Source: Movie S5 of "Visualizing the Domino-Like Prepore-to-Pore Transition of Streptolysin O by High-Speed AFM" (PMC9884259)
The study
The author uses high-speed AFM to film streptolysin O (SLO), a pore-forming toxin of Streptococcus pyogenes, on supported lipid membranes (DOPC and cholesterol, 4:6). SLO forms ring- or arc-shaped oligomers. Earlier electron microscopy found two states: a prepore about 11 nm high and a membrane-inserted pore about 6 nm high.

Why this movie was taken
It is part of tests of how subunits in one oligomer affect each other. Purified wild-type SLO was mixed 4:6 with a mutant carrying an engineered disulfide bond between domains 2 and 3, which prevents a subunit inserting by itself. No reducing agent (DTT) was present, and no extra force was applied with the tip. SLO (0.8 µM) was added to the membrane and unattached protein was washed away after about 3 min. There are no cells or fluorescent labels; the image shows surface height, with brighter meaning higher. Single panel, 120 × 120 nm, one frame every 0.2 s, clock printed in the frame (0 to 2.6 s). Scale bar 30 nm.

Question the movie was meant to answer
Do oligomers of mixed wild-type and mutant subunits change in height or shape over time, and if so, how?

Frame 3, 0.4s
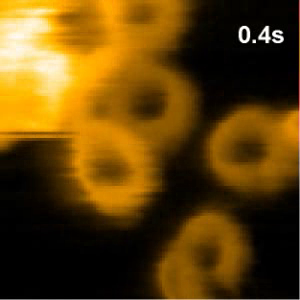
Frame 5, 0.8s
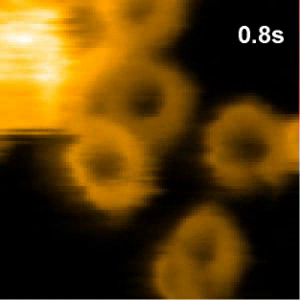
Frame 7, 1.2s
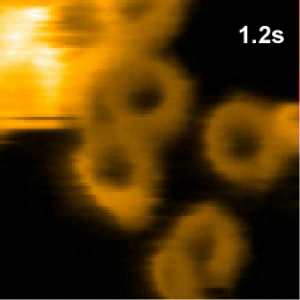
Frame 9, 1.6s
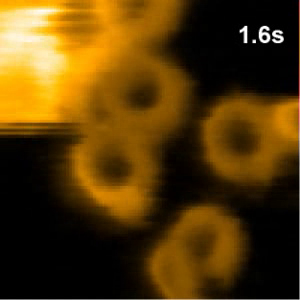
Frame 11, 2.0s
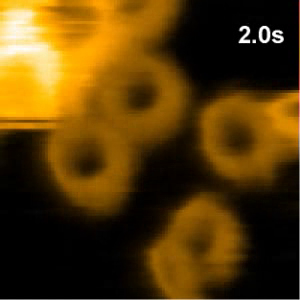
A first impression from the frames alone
One oligomer collapses in two abrupt blocks, and the low/tall border stays fixed for about 0.8 s. Seen: the ring is tall nearly all round at 0.8 s. At 1.0 s the wall near the central ring and the flank facing the isolated ring are low. The far rim stays tall through 1.8 s and is low at 2.0 s. Between the drops the border between low and tall parts hardly moves. Known: the background describes tall prepores and low pores, and locked subunits should not insert alone. Inference: collapse is neither all-or-none round the ring nor a steady subunit-by-subunit wave. It looks block-wise. A block could be a run between locked subunits, or one of two arcs joined end to end with the border at the joint. The late fall of the second block shows that whatever stopped the first did not hold it permanently. Neither block border nor composition is directly visible.

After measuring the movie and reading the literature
A toxin ring sinks in stages, with pause
In one streptolysin O ring made of normal and locked subunits, a bit under half of the wall stayed standing for at least 0.8 s before sinking; one of two filmed rings of normal toxin also paused, for a shorter time, so locked subunits are not proven to be the cause.

Streptolysin O rings stand tall on the membrane and drop as their subunits insert. The first reader saw one mixed ring drop in two blocks with a fixed border, and suggested that locked subunits, or a joint between arcs, set the blocks. The cause cannot be tested here: there is one such event, composition is invisible, and no force record is given.

Two stages are seen. The whole rim is tall until 0.4 s, 36-44% of it is tall from 1.0 to 1.8 s, and none at 2.0 s. The right border stays at 36-47 degrees through the pause. The left stays near 179-203 but is a broad slope, shifting by up to about 20 degrees with the choice of centre or cut level. Neighbouring low rings are level and the hole floor also steps down, so drift or scaling is not the cause.

The first drop was not a clean block. The flank facing the isolated ring sagged from about 210 grey levels to about 195 at 0.4 s and about 175 at 0.6-0.8 s, reaching about 142 at 1.0 s. That fits the paper's report of a segment at intermediate height in this movie. Streaks there mean tip contact may contribute.

Other movies give mixed support. A wild-type ring in S1 holds its border at 295, 284 and 292 degrees over 0.4-0.8 s and is all low at 1.0 s; the paper's Fig. 2c plots this without comment in the passages read. But that ring was cut and its hold was shorter. The other wild-type ring, S2, does not pause, so wild-type pauses are 1 of 2. In S4, locked subunits released with DTT, the tall arc first shrinks, which shows that the measure detects movement; then only one border holds. The forced 8:2 ring in S7 shows no hold.

So a pause can occur without locked subunits. Whether locked subunits lengthen it, or set its border, is open: random 4:6 rings would often contain one or two runs of five or more locked subunits, enough for the reader's idea to remain possible.

The paper's model assumes the reaction does not stop once begun. The nearest later paper, PMC11940705, proposes coordination by six-subunit blocks and cites this work for rings part prepore, part pore. What remains new is one timed 0.8 s hold in a mixed ring. Pause lengths counted against mutant fraction, at several tip forces, would decide.

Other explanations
Probabilities are for the main cause of the S5 pause and may overlap.

1. Locked subunits hold the border (about 25%). For: 60% mutant; the S5 hold is the longest that then finished; the 'partial' class is largest at 4:6 after 25 min (Fig. 4); if a barrier needed five or more locked subunits in a row, a random 30-50-subunit ring would have on average 0.9-1.6 such runs and two or more in 22-50% of rings, so two borders are plausible. This corrects my earlier view that too many runs would be expected. Against: one wild-type ring also pauses; composition is invisible.

2. Two arcs joined end to end (about 15%). For: teardrop shape; the paper reports arcs joining in the pore state. Against: no seam seen at the borders beforehand, at limited resolution.

3. Six-subunit blocks as proposed for perfringolysin O (about 10%). For: checks. Against: the tall arc of 133-162 degrees is larger than one six-subunit block in a 30-50-subunit ring; multiples of six are not excluded.

4. Scan or display artefact (under 5%). For: streaks and line jumps. Against: level reference rings, five consistent frames.

5. Tip contact triggers or delays the drops (about 15%). For: streaks on the right flank where the sag begins. Against: no deliberate force (background); untested.

6. Steady slow wave (under 5%) during the pause: border travel too small. The early right-flank sag is gradual, which is partly in its favour before 1.0 s.

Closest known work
Nearest: PMC9884259 (source; opened). Same: a wild-type SLO ring in Fig. 2c with a held border followed by sudden completion. Different: wild-type, cut ring, 0.4 s hold, not remarked on. Next: PMC11940705 (opened, passages): perfringolysin O complexes in multiples of six; proposes that larger complexes pass through mixed prepore and pore sub-complexes, and cites the source paper for seeing this. Different: no pause timing or mutant-mixture movie in the passages read. PMC4381977 (opened, passages): suilysin locked prepore converted with DTT; AFM frames of minutes, too slow for borders within a ring. PMC4714976 (opened, passages): whole locked perfringolysin O rings compressed; no border within a ring found in the passages read. Left as new: only the measured 0.8 s hold in one closed-looking mixed ring, with a gradual sag before it. PMC4841516, PMC9457685 and PMC10086847 were seen as search openings only.

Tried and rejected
Display scaling or drift: rejected, reference rings level and ring recentred each frame. Repeated frames: none in S5; S1 differences also non-zero. Tracking of the isolated right ring failed; fixed windows used instead. Low rim values at 270-360 degrees in S5 can be set by the neighbour's wall, so they are upper limits. Frame 11 left-rim values of about 100-120 come from a misplaced centre as the ring shifted left. A single abrupt first drop: rejected for the right flank. My earlier count of two movies with a held border was narrowed to one clear case after the same border measure was run on S1, S2, S4 and S7. My earlier argument that random mixing would give too many locked runs was withdrawn. Searches found no direct report of timed pauses in mixed rings, within open papers only.

